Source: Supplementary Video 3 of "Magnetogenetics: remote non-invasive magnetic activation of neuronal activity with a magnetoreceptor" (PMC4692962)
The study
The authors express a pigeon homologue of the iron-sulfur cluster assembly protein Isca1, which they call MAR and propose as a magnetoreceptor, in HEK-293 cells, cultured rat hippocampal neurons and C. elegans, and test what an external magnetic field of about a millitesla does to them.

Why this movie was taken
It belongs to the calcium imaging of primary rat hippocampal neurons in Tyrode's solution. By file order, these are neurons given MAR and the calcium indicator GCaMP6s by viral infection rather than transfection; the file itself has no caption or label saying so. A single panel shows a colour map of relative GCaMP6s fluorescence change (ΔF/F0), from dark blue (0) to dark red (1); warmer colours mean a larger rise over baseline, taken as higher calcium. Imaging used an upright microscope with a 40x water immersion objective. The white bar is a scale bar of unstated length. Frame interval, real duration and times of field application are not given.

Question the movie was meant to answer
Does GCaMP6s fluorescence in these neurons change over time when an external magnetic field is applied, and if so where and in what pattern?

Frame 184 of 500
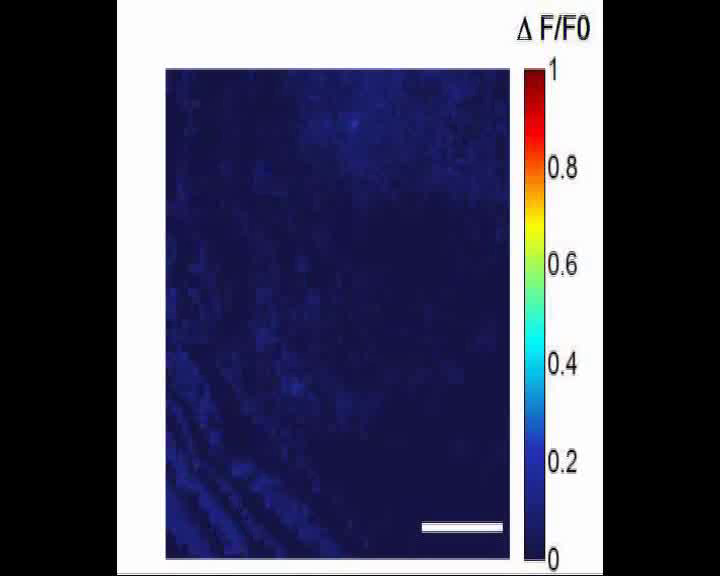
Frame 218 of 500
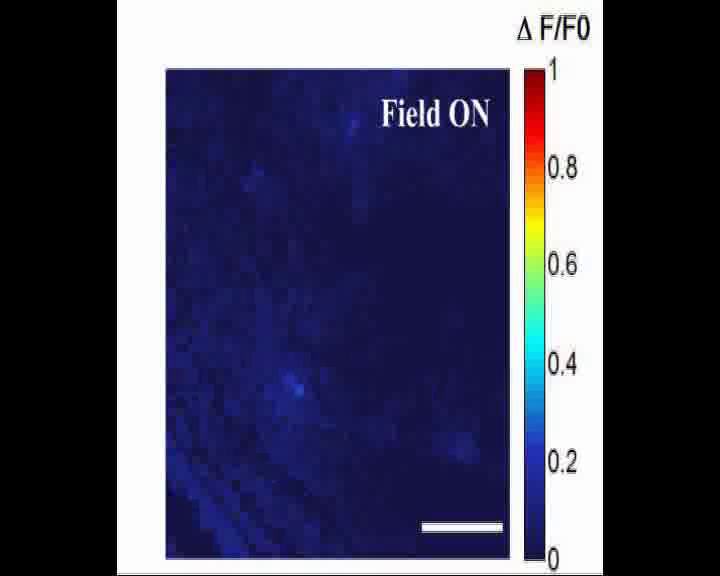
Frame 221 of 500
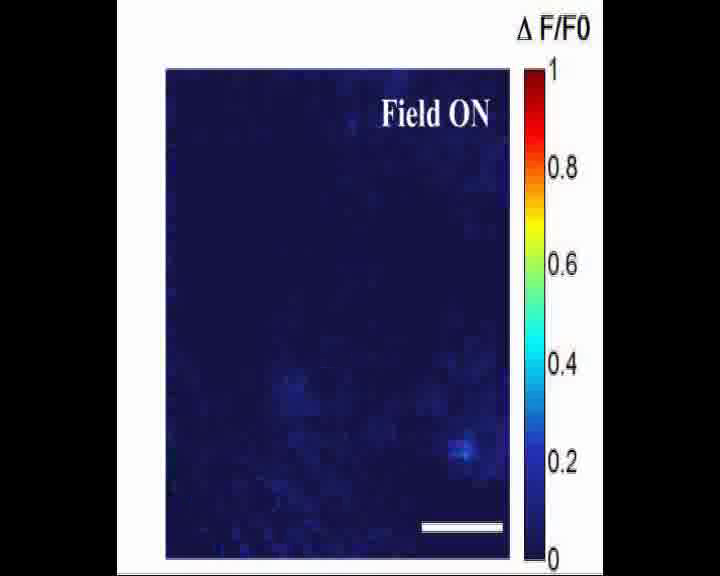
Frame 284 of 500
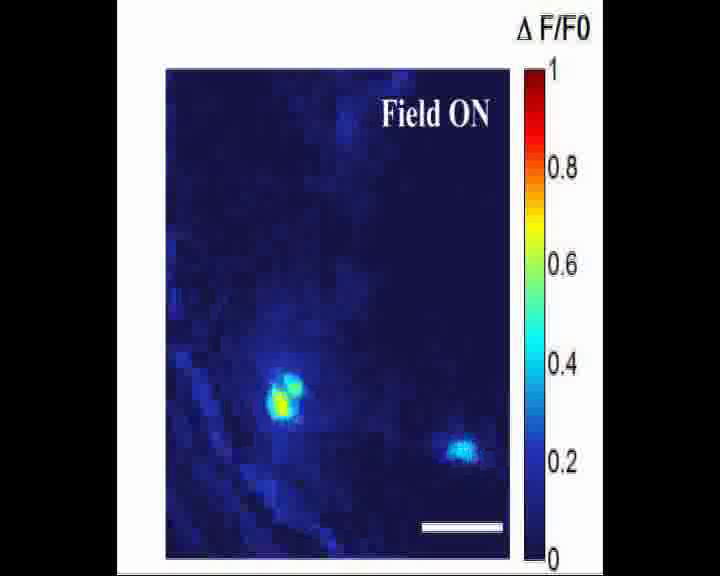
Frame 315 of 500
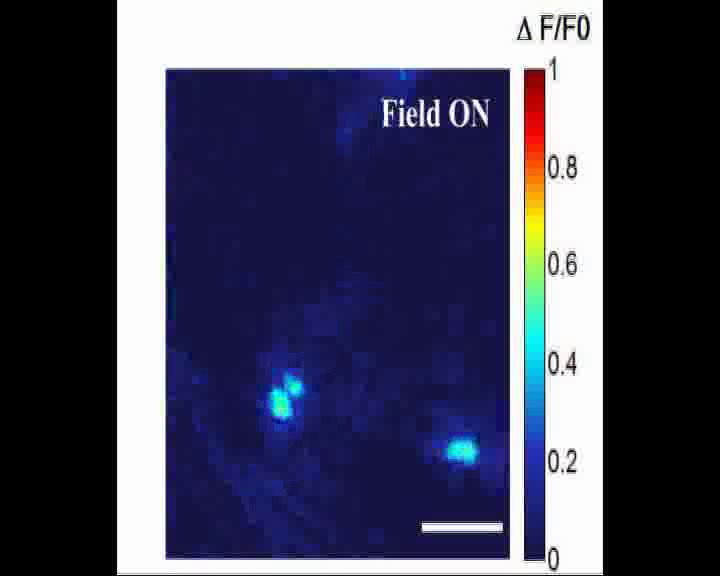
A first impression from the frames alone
The earliest responders were already marked before the field label. Frames: the far upper spot is visible by 157, the inward spot by 171-184 and a faint scale-bar patch by 200, all before 'Field ON' at 201. The inward and scale-bar sites are the first to rise clearly (257-284), and the upper site follows by 328. Inference: these cells were probably already drifting, active or stressed, so the field, if it acts at all, may have met cells already on their way up. This matters more for causality than the later amplitudes do.

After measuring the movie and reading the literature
One neuron brightened before the magnet label
In a movie said to show nerve cells switched on by a magnet, 1 of 24 responding spots was clearly a cell already brightening before the "Field ON" label; most of the others showed no early sign, and nothing here tests whether the magnet then added to it.

The question is whether the first neurons to light up had begun before the field. The decisive tests, a sham recording and raw traces, are not available, and my test of continuity through the label was inconclusive.

What can be counted: of 24 responding sites in this movie, one cell clearly ramps before the "Field ON" label at frame 201. It is the upper-right of two touching cells at the inward site. It reaches about a fifth of its final peak before the label. Its start depends on the model, between frames 120 and 181, but always precedes 201. Applied at pseudo-labels 101, 126 and 151, the same detector finds nothing; at 176 it finds only the upper spot; at 201 it finds the upper spot and this cell. Its larger neighbour stays flat until after the label, which argues against a lamp or focus change.

The rest of the claim is weaker. The scale-bar cell has a faint patch, 7% of its peak, with its best bend at 204, compatible with the label; display clipping hides its earlier course. The upper spot appears by 151-175 but plateaus, and the bright upper response is 24 pixels away, at a point with no early contrast. Twenty of 24 sites have little or no pre-label signal, including the largest late responders. Early brightness does not predict size (p=0.44), and its link with timing is not established (p=0.054).

Nor is it shown that the field did nothing to the early cell. Forecast from pre-label frames alone, a straight line under-predicts the later rise and an exponential over-predicts it. Spontaneous activity or slow drift is the likeliest source of the early rise; a field effect added on top is not excluded. The cause is untested.

It does not recur: 0 of 4 other movies show a comparable rise before the first stimulus. One site in Video 4 rises before its second label, after an earlier stimulus. A late-drawn label is possible here, though Video 2's labels agree with its plotted bars.

The paper does not report a pre-field rise. Fig. 2c begins at field onset, and no figure I opened plots this field of view. The text cites this movie for repeated activation, but it carries one label. The nearest paper, Pang et al., already found spontaneous oscillations unrelated to the field and no response to it. What is new is small: one cell, in compressed colour-mapped video, whose rise the label does not precede.

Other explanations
(1) Field really came on before the label was drawn (about 12%). For: no timing exists for this movie. Against: in Video 2, setting 515 frames to 80 s puts label onsets 101 and 266 at about the plotted bars of Supp. Fig. 1b (my reading); B and most sites bend after 201. (2) Slow focus or lateral drift, or bleaching correction (about 20%). For: ripples and streaks at lower left; upper spot plateaus; display hides negative changes. Against: A matches a cell's position and B beside it is flat. (3) Codec build-up of tiny differences (about 5% for A, more for the faint patches). (4) Field effect added to a pre-existing rise: compatible with A exceeding the straight-line forecast, and with B (222) and the scale-bar site (204) bending near or after the label; equally compatible with accelerating spontaneous activity. Not excluded.

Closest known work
PMC5352684 (Pang et al. 2017; opened) is nearest: coils described as the same, MagR-expressing HEK cells and hippocampal neurons, no field response, spontaneous oscillations not phase-locked to the field, explicit warning against reading spontaneous changes as magnetic responses. Left as new: one cell in the original authors' own movie that rises before the label; the passages I read do not analyse it. PMC6240619 (authors' reply; opened) asserts time-locked responses and rare spontaneous transients; does not mention it. PMC5470037 (opened in passages) calls the claims improbable. PMC5016093 (not opened, abstract only): physical limits.

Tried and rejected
My first draft said A runs through the label without a kink; the pre-label-only extrapolation does not settle this, so it is withdrawn. Whole-field flicker (about 67-69, 98, 117, 221, 315, 348) removed by local contrast and median filters. Upper spot as precursor: rejected. Early level predicting size: no relation (p=0.44); predicting timing: p=0.054, not established. Inward site as one cell: rejected. In other movies, label text and scale bar were picked up as false cells and ignored. MOESM10 label detector failed. For the scale-bar site and B the pre-label exponential forecasts are absurdly large (up to 8), so unusable.

